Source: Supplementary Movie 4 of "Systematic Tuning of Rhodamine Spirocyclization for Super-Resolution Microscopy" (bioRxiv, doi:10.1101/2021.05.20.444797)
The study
The authors chemically modify rhodamine dyes to shift the balance between a fluorescent open form and a non-fluorescent closed (spirocyclic) form, attach them to HaloTag or SNAP-tag ligands, and test them as probes for different kinds of fluorescence microscopy.

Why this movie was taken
It belongs to the tests of modified dyes for single-molecule localization microscopy, a method that builds an image from the positions of individual fluorophores. The cells are fixed human U-2 OS cells stably expressing Cep41-Halo, a microtubule-binding protein fused to HaloTag. The HaloTag is labelled with probe 33, a tetramethylrhodamine (TMR) derivative carrying a trifluoroethylamide. The grey signal is fluorescence of this probe. These are raw camera frames, single panel, not a reconstructed super-resolution image. No short-wavelength light or additive was used with this probe. Stated frame rate 100 fps; the file appears to contain each frame about twice, and no clock is printed. Scale bar 10 µm.

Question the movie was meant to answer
How does the fluorescence of the probe behave from frame to frame, and where in the field does signal appear?

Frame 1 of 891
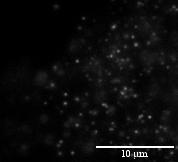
Most of the probe 33 molecules in this fixed U-2 OS cell are probably dark at this instant, with only a sparse subset fluorescing. Each dye is bound covalently through HaloTag to Cep41, a protein that sits along microtubules, so the label should trace the cell's microtubule network. Fixation has stopped transport and microtubule growth, so changes in signal should come from dye chemistry rather than cell behaviour.

In rhodamines of this type, the amide nitrogen can attack the xanthene core and form a colourless spirolactam; reopening restores the conjugated, fluorescent form. The trifluoroethylamide of probe 33 is meant to tune this balance so that a molecule is closed most of the time and opens spontaneously and briefly, without an activating light pulse. The movie tests whether that happens.

Here the fluorescence appears as separate spots about half a micrometre wide, the size expected of diffraction-blurred single emitters, though the brighter or elongated ones may be several close neighbours. Broader, fainter discs are probably dyes above or below focus. Spots crowd over one side and thin out to an almost empty corner, which probably lies beyond the cell edge. No continuous microtubule is visible yet, as expected if few labels emit at once. One frame cannot show blinking.

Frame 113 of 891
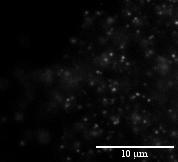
Probe 33 molecules are now blinking: the emitting set has turned over many times in roughly half a second (about 56 camera frames, allowing for duplicated frames). In the cell interior, about four in five in-focus spots are gone one camera frame (10 ms) later, so most bursts last only one or two frames. Fixed Cep41 cannot move this far, so the apparent shifts are different dyes switching on rather than one label travelling.

New emitters without an activating pulse fit spontaneous opening of the spirolactam from a large dark pool. A spot's disappearance is less informative: the dye may have closed again, entered another dark state or bleached. The cell's fluorescence is already about 5% below its first quarter second, so losses may slightly exceed openings.

The openings are not scattered at random. Added together, these frames' spots crowd onto lines, roughly twice as densely as beside them: one along the border with the empty corner and a thicker one about 3 µm inside. These are probably microtubules or bundles carrying Cep41, though no single frame shows them. The corner stays nearly dark, as expected outside the cell.

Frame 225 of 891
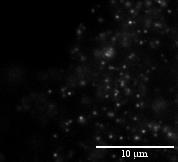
Probe 33 keeps cycling a sparse subset of its molecules through the open form, but slightly fewer are open than at the start. About 1.1 s into the recording the cell's fluorescence is some 12% below its first quarter second. Individual spots stay about as bright, so dyes are being lost from the cycling pool, by bleaching or long-lived dark states, a little faster than new openings replace them.

One interior patch brightened within about 20 ms and now holds several overlapping emitters, close to where two spots shone earlier. A molecule there may have reopened, but dense Cep41 label offers many neighbouring dyes, so these frames cannot separate reopening from first opening. A chance overlap of bursts is also possible.

The openings of this half second fall along the same lines as those of the previous one, although the individual emitters differ. Different Cep41 labels taking turns along fixed microtubules would do exactly this. New emitters also lit along the boundary with the empty corner, none clearly beyond it now, so probe binding seems confined to the cell.

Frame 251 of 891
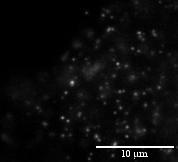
Probe 33 opens and goes dark within one or two camera frames. Over about 0.13 s (26 file frames, roughly 13 camera frames), most in-focus spots are replaced every 10 ms, and the fluorescence left at a site falls about fourfold per frame. Fast spiro-closing of the amide would fit such short bursts, although dark states and bleaching still cannot be excluded. The number of lit spots holds steady over this short stretch.

The crowded interior patch was equally brief: within about 20 ms it gave way to a compact spot at its site with others nearby, and that spot was soon gone. It was therefore a coincidence of bursts, not a lasting Cep41 aggregate that stays lit.

A row of about six spots, nearly 4 µm long, lit across the interior about 30 ms into this interval and vanished in the next frame. It lies along a line where openings had already been crowding, so it probably shows several labels on one microtubule opening together.

Hazy patches also come and go, including one now about 2 µm across; these are probably several emitters out of focus, though mobile unbound dye is possible. The empty corner stays dark.

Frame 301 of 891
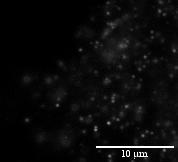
Probe 33 keeps supplying brief bursts from its largely dark pool: over this quarter second (about 25 camera frames) the lit set is renewed at each look, and the cell's fluorescence holds near the level it had already fallen to, about 12% below the start. Any further loss is too small to see over so short a stretch.

The 2 µm haze was gone within about 40 ms, and other patches have since flashed elsewhere, so it was not steady autofluorescence. Toward the cell's sparse left-hand part, emitters repeatedly appear as broad, faint discs while sharper spots dominate the interior. Much of the Cep41 label there probably lies outside the focal plane, although a few sharp spots show that some is in focus.

A faint streak about 4 µm long now lies roughly 3 µm inside the cell boundary; it began to light about 10 ms earlier. It follows the thick line on which openings have crowded since the first half second. Several Cep41 labels opening together along a microtubule or bundle are therefore the best explanation, and chance overlap or a wandering free dye is unlikely to pick out that line.

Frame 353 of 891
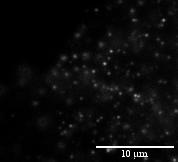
Probe 33 continues its brief, sparse blinking over another quarter second (about 26 camera frames), with the cell's fluorescence now about 14% below the start, so the pool of dyes able to open is slowly shrinking. The streak inside the boundary was gone within about 10 ms, as expected if it was a few short bursts coinciding on one filament.

Cep41 is now probably revealing a piece of the microtubule network. Emitters in the cell interior form an uneven row about 6 µm long. Shorter rows lit along parts of nearly the same line about 0.13 s and 0.6 s earlier, then largely vanished. Taking all frames so far, spots fall on this line about 1.5 to 2 times as often as beside it. Because fixed Cep41 stays put, such recurrence is expected if different dyes, or the same dyes reopening, take turns along one microtubule or bundle. It is hard to explain as chance overlap, though the full row itself lasted one frame.

Toward the sparse left side, one broad emitter now appears as a faint ring, typical of a defocused dye, which supports the earlier reading that Cep41 there lies partly outside the focal plane.

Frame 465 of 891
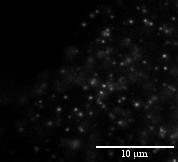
Probe 33 still blinks sparsely about 2.3 s into the recording, but its reserve is measurably lower. Over this half second (roughly 56 camera frames) the lit set was renewed at each look, and the cell's fluorescence is now about 18% below the start. Frame-to-frame scatter in spot number is larger than this slow fall and hides it in any few frames. Bleaching or long-lived dark states could account for it.

The interior row did not reappear whole. Short groups of spots lit near its line about 0.1 and 0.2 s later, then the line became patchy or dim; now only a few spots lie near it, in a cluster with a different trend. Summed over this interval alone, however, the line again collected about twice as many spots as places just to either side. Different Cep41 labels along one microtubule would give such piecemeal sampling, so the microtubule reading is now well supported.

Toward the sparse left side, several compact spots now shine alongside faint discs. More Cep41 there is therefore in focus than I suggested; the label probably spans several depths. The empty corner stays dark.

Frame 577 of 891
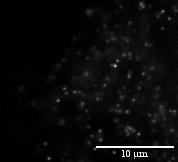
Probe 33 is still drawing brief bursts from its dark pool about 2.9 s in, with the cell's fluorescence now about 20% below the start. Over this half second (roughly 56 camera frames) the interior thinned briefly, then refilled within about 0.1 s. Such dips are no larger than expected when a few dozen dyes open independently, and they ride on the slower loss of dyes from the pool.

The Cep41 label along the cell's edge now shows a repeat: a broken line of mostly faint, blurred emitters borders the empty corner, close to where a similar line lit about 0.28 s earlier. Sampling the rim of a labelled region would also place the outermost spots there. But over this interval openings are nearly twice as dense on that line as just inside it, and almost absent outside. Different dyes taking turns along a peripheral microtubule or bundle therefore fit better than a bare rim. It is a different filament from the streak seen earlier, which lay about 3 µm farther in.

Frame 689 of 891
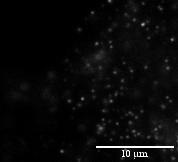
Probe 33 keeps renewing its sparse emitting set, now about 3.4 s in, but the cell's fluorescence has fallen to about three quarters of its starting level. Single spots were about as bright by the end of this interval as at the start, so fewer dyes are open at once; bleaching or long-lived dark states are slowly draining the pool. The interior's brief thinning and refilling is random scatter on top of that.

Several rows flashed for single camera frames near 3.3 s. Four evenly spaced spots, nearly 2 µm long, lay on the thick line about 3 µm inside the edge, where openings have crowded throughout, as labels sharing one bundle would. A more striking curved row about 4 µm long lit some 30 ms before it, but no line of accumulated openings runs there, so it may be chance. Eye-catching rows alone are therefore weak evidence, including the uneven row about 6–7 µm long now crossing the interior.

Near the cell's upper edge, several sharp spots shine where the previous frame held mostly blurred discs, so dyes at different heights probably take turns. About 4 µm inside the edge, a haze 2–3 µm across covers roughly the area that was hazy 0.1 s and, more faintly, 0.4 s earlier. Such recurrence favours fixed, out-of-focus label over wandering free dye.

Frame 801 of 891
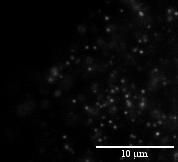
Probe 33 is still renewing its emitting set about 4.0 s in, at about 73% of its starting fluorescence, so the dark pool continues to drain slowly beneath the random dimming and refilling.

The clearest single-frame sign of Cep41 on a filament came at the cell's edge. About 0.1 s into this interval a nearly continuous, straight streak 5–6 µm long lit beside the empty corner, its upper end hooking inward. It was strongest for one camera frame and gone about 20 ms later. A fainter streak about 3 µm long followed near the lower part of the edge roughly 0.12 s afterwards. Over the interval, openings were about twice as dense along the edge as just inside it, so a fixed peripheral microtubule or bundle is more likely than the mere rim of the label. The broken row now near the edge is weaker evidence: its lowest spots lie on the streak's line, but higher ones stray 0.6 to 1.6 µm inward and probably belong to other microtubules.

Haze a few micrometres inside the edge came and went, spreading as a band several micrometres long before fading, as out-of-focus labels opening in turn would do. A 3–4 µm interior row vanished within 0.1 s and remains ambiguous.

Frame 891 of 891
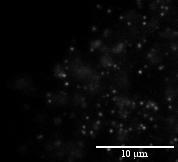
Probe 33 ends the recording, about 4.5 s in, still drawing short bursts from a dark pool that has visibly shrunk. The cell's fluorescence is about 28% below its first quarter second and in-focus interior spots are about a fifth fewer, while single spots remained equally bright. Bleaching or passage into long-lived dark states would both do this. That most of the signal survives shows a large reserve of closed dyes, repeated reopening or both; dense Cep41 label hides their shares.

No continuous streak returned at the cell edge, but sparse spots kept falling along it more densely than just inside, so the peripheral filament gained support without lighting as a whole. The interior lines also continued to collect spots. Added over the whole recording, the openings draw a criss-crossing mesh of filaments, the pattern expected of microtubules decorated by Cep41, even though each frame holds only scattered points.

Haze a few micrometres inside the edge shifted and split into several patches, fitting out-of-focus labels opening in turn. The empty corner stays dark apart from rare faint flashes, so signal follows the labelled cell.

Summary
Probe 33, bound through HaloTag to Cep41 in this fixed cell, blinks sparsely. The likely mechanism is that the trifluoroethylamide keeps most dyes closed as a dark spirolactam (as in related amide rhodamines, PMC10313827), and individual molecules open spontaneously and briefly. From the first frame, scattered spots light while most label is presumably dark. About four in five in-focus spots are gone one 10 ms camera frame later, so a typical burst lasts one or two frames. Renewal continued to the end at about 4.5 s, but openings did not fully balance losses: the cell's fluorescence fell steadily by about 28% and in-focus interior spots by about a fifth, while single spots stayed equally bright. Bleaching or long-lived dark states are therefore slowly draining the pool. Brief thinning of the interior was random scatter. Because fixed Cep41 stays put, changing positions mean different dyes emitting. No lasting filament showed in any single frame, but openings added over about half a second already fell along lines, and over the whole recording they draw a mesh of filaments.

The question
The movie answers this well for frame-to-frame behaviour: bursts are brief (frames 225–251) and sparse emission persists without an activating pulse (frames 1, 353, 689 and 891), with a slow decline. The same probe on a nuclear-pore protein (Supplementary Movie 3) goes dark at the same pace, which points to the dye rather than Cep41. Signal lies in the cell interior, appears broader and fainter toward the left, and nearly avoids the upper-left corner, which is probably outside the cell. Within the cell it concentrates on filaments that recur in separate stretches of the movie, as expected for Cep41 on microtubules; the nuclear-pore movie instead adds up to dots. Tubulin itself is not shown. The movie cannot separate spiro-closing from other dark states or bleaching, nor reopening from first opening.

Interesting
1. Haze recurs as a band 3–4 µm inside the cell edge (frames 251, 689 and 891), in overlapping but shifting patches. Label concentrated above or below focus, perhaps where the cell thickens, could explain it. I am fairly confident it reflects fixed label, because the band returns in the same place in every half second. Three-dimensional localization, and a washed control lacking HaloTag, would test this against free dye.

2. Parts of filaments occasionally light almost whole for one or two camera frames: a streak about 3 µm inside the edge in frame 301, a 6 µm interior row in frame 353, and a 5–6 µm streak at the edge near 3.5 s. All three lie where other frames' openings also crowd, so they are probably microtubules or bundles. A curved row near 3.3 s has no such support and may be chance. What lets several dyes on one filament open together is unclear; chance coincidence on densely labelled bundles is the simplest guess. Comparing such events with simulated independent blinking would test it.

3. A few brief spots lie beyond the cell edge, the clearest about 4 µm out in frame 1, with others in frames 7, 599 and 779. They could be dye stuck to glass, free dye, or label in a thin protrusion. Scattered dots outside the nucleus in the nuclear-pore movie make some off-target dye plausible. A membrane stain, and probe applied to bare coverslips, would help.

